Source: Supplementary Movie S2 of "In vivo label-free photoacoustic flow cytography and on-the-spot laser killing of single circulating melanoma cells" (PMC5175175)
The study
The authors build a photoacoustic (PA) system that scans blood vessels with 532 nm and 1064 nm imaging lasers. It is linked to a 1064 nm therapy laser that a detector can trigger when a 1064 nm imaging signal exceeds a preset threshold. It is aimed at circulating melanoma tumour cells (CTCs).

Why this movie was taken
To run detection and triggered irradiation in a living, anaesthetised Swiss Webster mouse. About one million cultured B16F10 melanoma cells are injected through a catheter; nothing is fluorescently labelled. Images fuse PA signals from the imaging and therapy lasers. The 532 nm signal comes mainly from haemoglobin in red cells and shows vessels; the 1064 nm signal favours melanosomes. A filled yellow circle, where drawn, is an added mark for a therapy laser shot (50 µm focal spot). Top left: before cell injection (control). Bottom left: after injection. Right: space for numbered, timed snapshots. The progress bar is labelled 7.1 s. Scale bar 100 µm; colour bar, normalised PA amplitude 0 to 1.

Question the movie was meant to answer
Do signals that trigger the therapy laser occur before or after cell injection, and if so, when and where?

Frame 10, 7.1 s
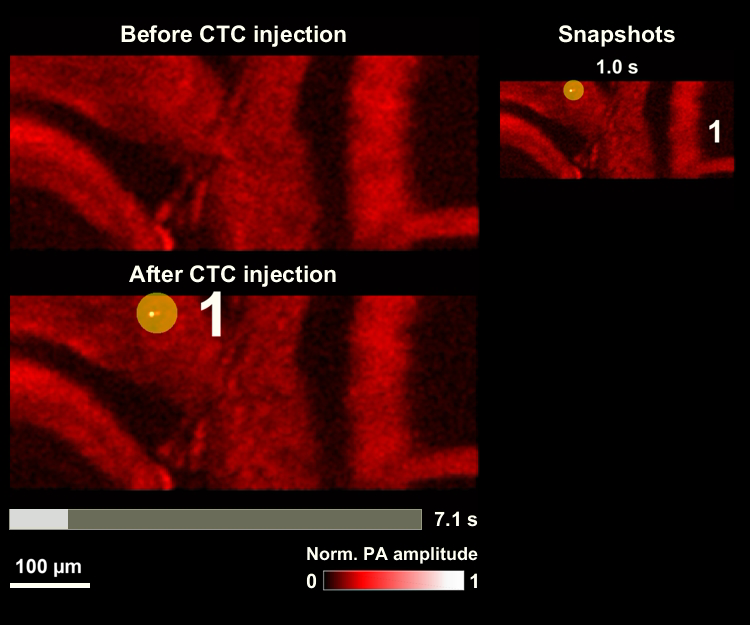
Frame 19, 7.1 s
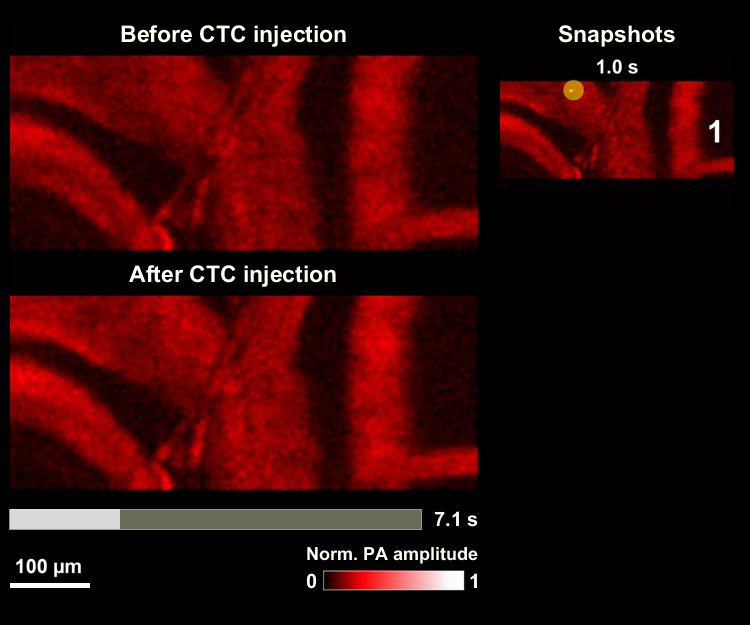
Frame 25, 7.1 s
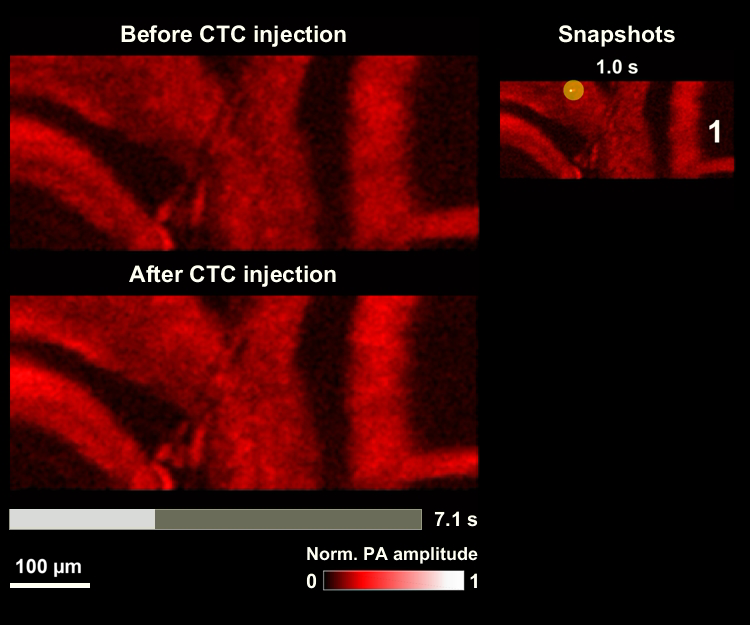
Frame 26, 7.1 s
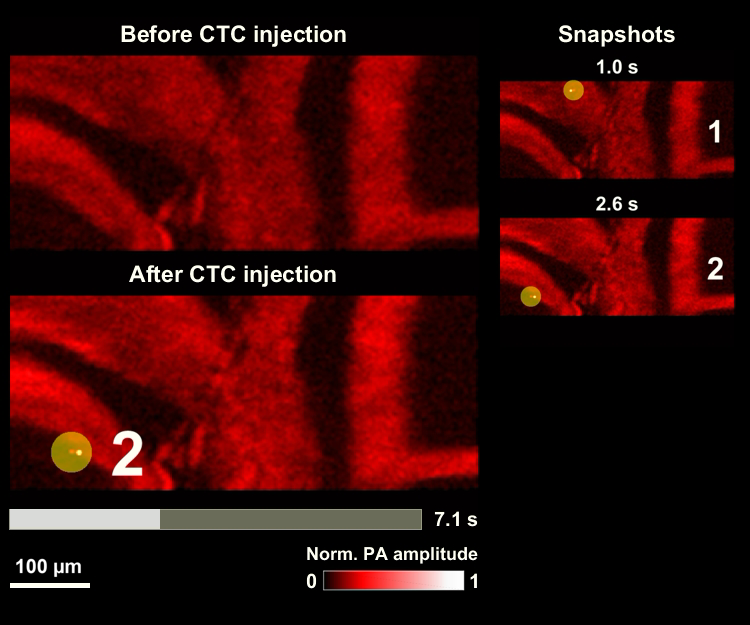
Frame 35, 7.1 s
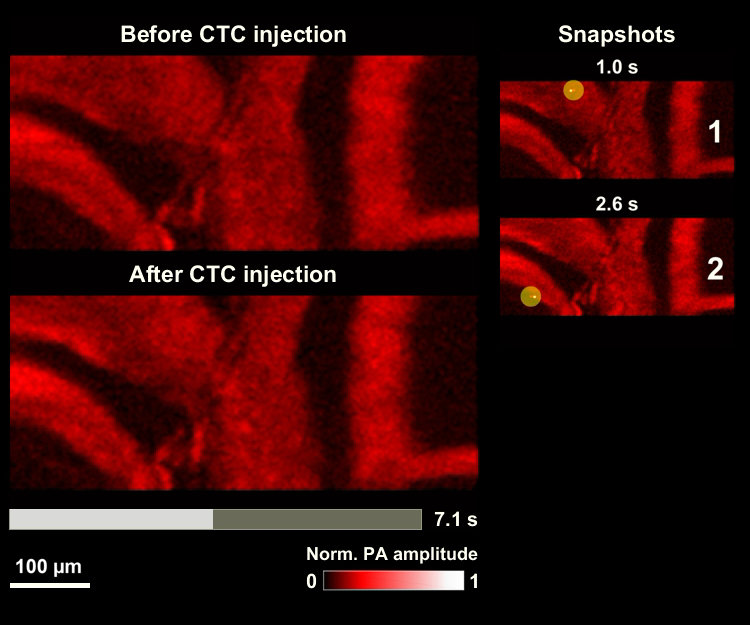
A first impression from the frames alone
Event positions imply that some cells crossed part of the field undetected before being shot. Seen: event 1 lies close to one margin of the field in the left branch. Event 3 lies close to the opposite margin in the trunk that this branch joins. Event 4 lies near mid-field at the junction, roughly 100 µm or more from the nearest margin along the vessel. No source was seen upstream or downstream in the frames just before any of them. Inference: if branch and trunk are one vessel with one flow direction, a cell at event 1 and a cell at event 3 cannot both have just entered the view. At least one had already travelled through the imaged vessel without triggering, and event 4 probably had too. A cell can therefore be invisible in some scans while passing through, because of speed, depth, sparse sampling or orientation. This weakens the argument that disappearing after one scan means destruction. Not discussed in the background or earlier notes.

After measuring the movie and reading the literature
Some tumour cells crossed unseen before being shot
Blood in the imaged vein flows from the top of the picture to the bottom, and two of the three tumour cells shot there first appeared well inside or near the exit of the field, so the scanner had probably missed them on several earlier passes; in a companion movie two other cells were visible in only 15 of 47 scans.

The first reader saw triggered shots at very different places along one vein and argued that some cells must have crossed part of the field unseen. What could not be tested comes first: depth, raw sub-threshold signals and a repeat without the therapy laser are unavailable, and a speed control in Movie S1 failed.

The positions are right. Event 1 is 26 µm below the top margin, event 4 is 115 µm and event 3 is 226 µm, near the bottom. No displayed spot precedes any of the four events, although a moderate planted spot is recovered.

The missing premise was flow direction, and the movie contains it. Red-cell texture moves down in the trunk in 7 of 7 clips, down beside event 3 and in the upper middle branch, and down-right in the left branch, while the right artery moves up. Both branches drain into the trunk. Event 1 is near an inlet and event 3 at the outlet. At the authors' 0.20 mm/s, event 3's cell needed about 11 scans to get there and event 4's about 6. So 2 of 3 vein events probably followed missed scans. Event 3 is the stronger case. Before event 4 the flow signal is almost flat, and a thin vessel crosses at its position.

The recording is not continuous. Four events from five minutes were joined, with joins near frames 19, 41 and 61. Intervals between events mean nothing, but about ten continuous scans precede events 3 and 4.

Movie S1, with the therapy laser off, shows the behaviour directly: one arterial cell in 7 of 19 displayed scans and one venous cell in 8 of 28. Against a universal low rate, one cell in the tube was seen in 11 consecutive scans, another with gaps. The cause, whether depth, step size or orientation, is untested.

The reader's last step needs care. Eight empty scans after event 1 would occur by chance about 5% of the time at S1's rate, but 27-43% at the lower rate suggested by three events. Event 3 was leaving the field, and event 4 is followed by a frozen frame. Disappearance is thus weak evidence of killing, but the paper does not use it: it relies on lethal fluence and a large echo, and writes 'expected' killing.

The paper displays intermittent detection and mentions fluctuation for a cluster, without a per-scan rate. Missed B16F10 cells are known in this field. This is a modest quantification, not a discovery.

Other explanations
1. Two-inlet junction, so events 1 and 3 both had just entered: against, trunk flow is down in 7 of 7 segments. About 3%.
2. The cell came from another depth or a small vessel: a thin oblique vessel crosses at event 4 and small vessels lie beside the trunk near event 3. Figure 3 draws event 4 inside the vein. Depth is not shown, so untested. About 15% for event 4, 5% for event 3.
3. Fast entry between scans: needs over 2 mm/s against 0.20 reported. Below 2%.
4. Editing hides earlier detections: clips are concatenated, but continuous scans remain and the text counts only four events. About 3%.
5. False triggers: 20 min of control without a signal is reported; only 7.1 s are shown; cell identity was not tested independently. About 5%.
6. A survivor of an earlier shot recirculating: clips are separate in time; cannot be tested.

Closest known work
Nearest: PMC3875961 (opened, passages), review of photoacoustic flow cytometry: cells outside the detection volume are missed; 60-70% of strongly pigmented cells such as B16F10 are detected; false-negative rates 10-20% (strong) and 40-80% (weak pigmentation). Same: label-free misses of B16F10. Differs: whole-cell counts at one point, not repeated scans of one transit. PMC5175175 (opened): Movie S1 displays the intermittency, unquantified. PMC7069252 (opened, passages): one suspected melanoma cell seen at five instants crossing the field in a patient; shows tracking, not gaps. PMC7806591 (opened, passages): phantom study; non-normal amplitude distribution that depends on focus and position. PMC4793240 (listing only). Left as new: only the per-scan count in S1 and the flow-based reading of where S2 cells were first triggered.

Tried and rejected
Spots in frames 11, 27, 53 as surviving cells: rejected, they sit on circle centres and recur in S3. Event intervals as a rate: rejected, concatenated. Texture speed control in S1: FAILED (vein weak -33 px at lag 2, z 3.6; artery stuck near zero). 2D peak tracking at the event 3 wall and the left artery: no usable vector; the later down-minus-up test resolved the wall, the left artery stays unresolved. Right artery direction before injection: not found. Sub-threshold search: cannot be run on a thresholded display. S1 frames step by 0.12 s by time stamp although the caption says 16.6 Hz, so hidden scans may exist and 32% applies to displayed scans.

